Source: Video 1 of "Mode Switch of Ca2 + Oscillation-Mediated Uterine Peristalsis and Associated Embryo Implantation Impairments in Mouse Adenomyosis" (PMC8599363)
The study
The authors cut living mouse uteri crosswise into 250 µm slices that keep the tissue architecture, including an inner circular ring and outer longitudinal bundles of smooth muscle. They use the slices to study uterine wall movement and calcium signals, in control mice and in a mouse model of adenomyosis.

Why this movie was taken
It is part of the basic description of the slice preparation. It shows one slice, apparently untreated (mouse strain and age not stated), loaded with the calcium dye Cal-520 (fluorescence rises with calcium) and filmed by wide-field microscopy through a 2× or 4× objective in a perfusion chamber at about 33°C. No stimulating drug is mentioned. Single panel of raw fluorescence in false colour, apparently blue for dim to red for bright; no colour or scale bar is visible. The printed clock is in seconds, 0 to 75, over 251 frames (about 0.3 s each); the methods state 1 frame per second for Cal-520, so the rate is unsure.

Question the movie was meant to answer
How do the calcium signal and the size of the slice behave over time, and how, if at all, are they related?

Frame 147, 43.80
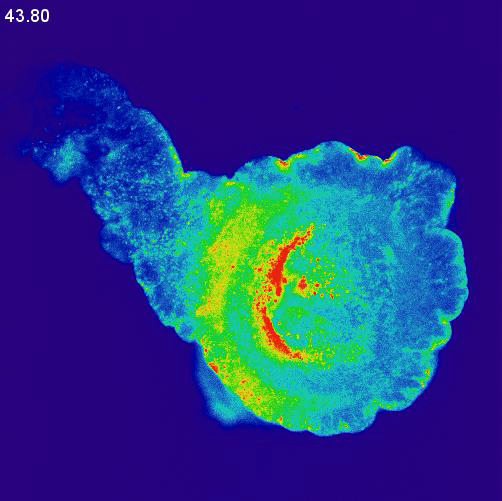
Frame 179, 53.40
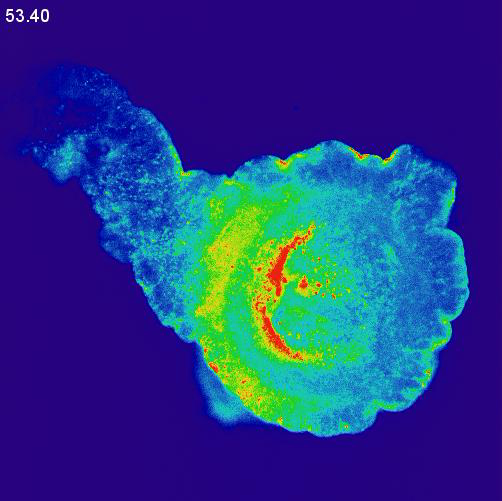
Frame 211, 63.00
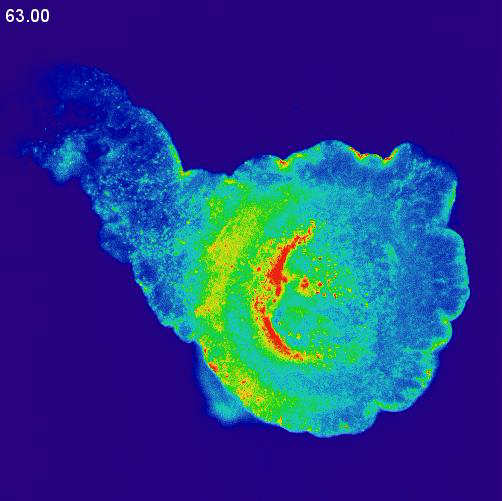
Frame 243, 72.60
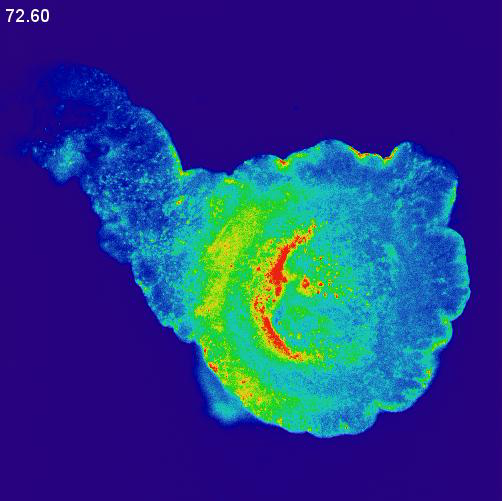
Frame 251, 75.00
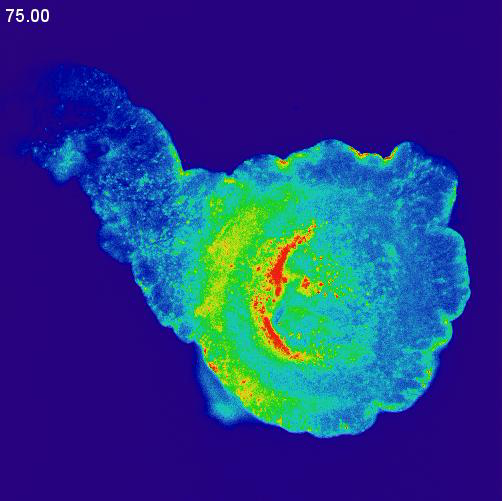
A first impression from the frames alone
A few cells fire alone twice while the whole wall is silent. Seen: a short oblique Cal-520 spot switches on within a frame or two at clock 39.0 and again at 70.2. It holds a plateau for roughly 4 s, then fades. Shape and place match both times, and no neighbouring strand, ring sector or notch follows. Small bright spots also linger near this edge late in the third and fourth bursts (about 20.4 and 26.1), possibly the same cells. Known: uterine muscle is normally coupled by gap junctions, so a few active cells feeding a large resting muscle may fail to trigger it. Inference: these may be weakly coupled pacemaker-like muscle, or a vessel muscle or interstitial cell with a slow rhythm of its own. No such event was noted in the 5 s before the episode, so nothing marks them as the wall's pacemaker.

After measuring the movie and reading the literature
A tiny uterine patch fires while muscle rests
In one mouse uterus slice, a small patch at the base of the supporting ligament twice switched its calcium signal on for about 4 to 5 seconds, about 31 seconds apart by the printed clock, while the muscle ring stayed silent.

The cell type and the cause were not tested: the film has no markers and no drugs, and it is short. What is seen is narrower. After a mouse uterus slice finishes a burst of contraction, one small patch where the ligament meets the wall lights up alone, 2 times in 1 slice, at 39.0 s and 70.2 s. It stays on for about 4 to 5 s, at 35 to 39 times the background variation, with a flat surround. Both events have nearly the same outline, and in both a tail rises one frame before the core. Drift and repeated frames do not explain it.

The ring gave no positive response in 2 of 2 events, down to about 1 to 3% of its burst rise. Two faint rises elsewhere in the ligament were found and not followed up, so silence is claimed only for the ring. The same patch was lit in the first burst with neighbouring strands. It was weak or absent later, and the bright spots the first reader linked to it lie some 20 px away.

A weakly coupled muscle strand fits best. Nearby tissue shifts with both events, and a control shows that glow alone does not cause this. Against it, the shift is not a clean inward pull, several points did not move in the second event, and the patch did not clearly follow later bursts. Vessel or lymphatic muscle remains a serious rival. The patch did not start the one burst whose beginning is visible: the ring rose first.

The onsets are about 31 s apart, but there are only three and one falls inside a burst. Seconds are also unsure, because the paper's own time bars disagree. I therefore make no claim of a clock.

The one testable other movie shows no such event, although planted half-size events were found 20 of 20 times in each window. The paper's Fig 1C contains a streak at the expected place, unmarked; its trace covers circular muscle only. Both lines of Supp Fig 1 miss the patch by position.

The behaviour is of a known kind. Human myometrial slices show asynchronous calcium in some cells between contractions, and non-propagating oscillations were measured in rat slices. What is left is the place, the tissue and the repeated shape and order in one slice. Long recordings with muscle, vessel and interstitial markers would decide between the readings.

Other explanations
1. Vessel or lymphatic muscle with its own rhythm, about 25%. For: mesometrial site; onsets about 30.9 and 31.2 s apart; weak or absent in later bursts. Against: lit with ligament strands in burst 1; no vessel outline seen. Only two intervals, the first onset being inside a wall burst.
2. Interstitial cell cluster, about 10%. For: independence from the ring. Against: strand shape and local tissue movement. No marker.
3. Wall pacemaker that failed to capture, under 5%. Against: the one burst with a visible start began in the ring at about frame 20, some 8 frames before the patch; no ring response in 2 of 2 events. The film shows only 5.7 s before that burst, so an earlier event is not excluded.
4. Artefact, under 2%. No identical consecutive frames, drift under 0.5 px in frames 113-251, same place and shape twice, flat surround.

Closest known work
- PMC4280886 (opened by passages), nearest: human term myometrium slices show asynchronous calcium fluctuation in some cell populations between global contractions, partly nifedipine-resistant; it also says Burdyga 2009 measured non-propagating oscillations in individual cells of rat slices. Same: local activity with no global contraction. Different: pregnant human tissue. Left as new: mouse whole-ring slice, a mesometrial site, two matching 4-5 s plateaus with a repeated tail-to-core order.
- PMC8599363 (source, opened): streak visible in Fig 1C image 4, not described.
- PMC13134432 (opened by passages): review; initiation recorded from several uterine sites; no solo mesometrial patch found in passages.
- PMC6046083 (not opened, abstract start only): pregnant rat pacemaker zones at placental sites, electrical.
- PMC4503816 (not opened, abstract start only): single-cell calcium in human slices.
Burdyga 2009 and Bru-Mercier 2012 were not opened.

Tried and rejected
- Phase-correlation tracking stayed near zero while the notch moved over 25 px, so its burst trace is not used; template and flow tracking were used, and disagree by some px in bursts.
- The same late-burst cells: rejected by position.
- Patch as burst starter: the onset map speaks against it.
- Glow as the cause of apparent movement: tested and rejected.
- Clean inward contraction: not shown.
- Video 2 early change: at a moving edge, not counted. Video 6 rise at frames 54-56 runs into the burst, not isolated.
- Parts of checks crashed and were redone.

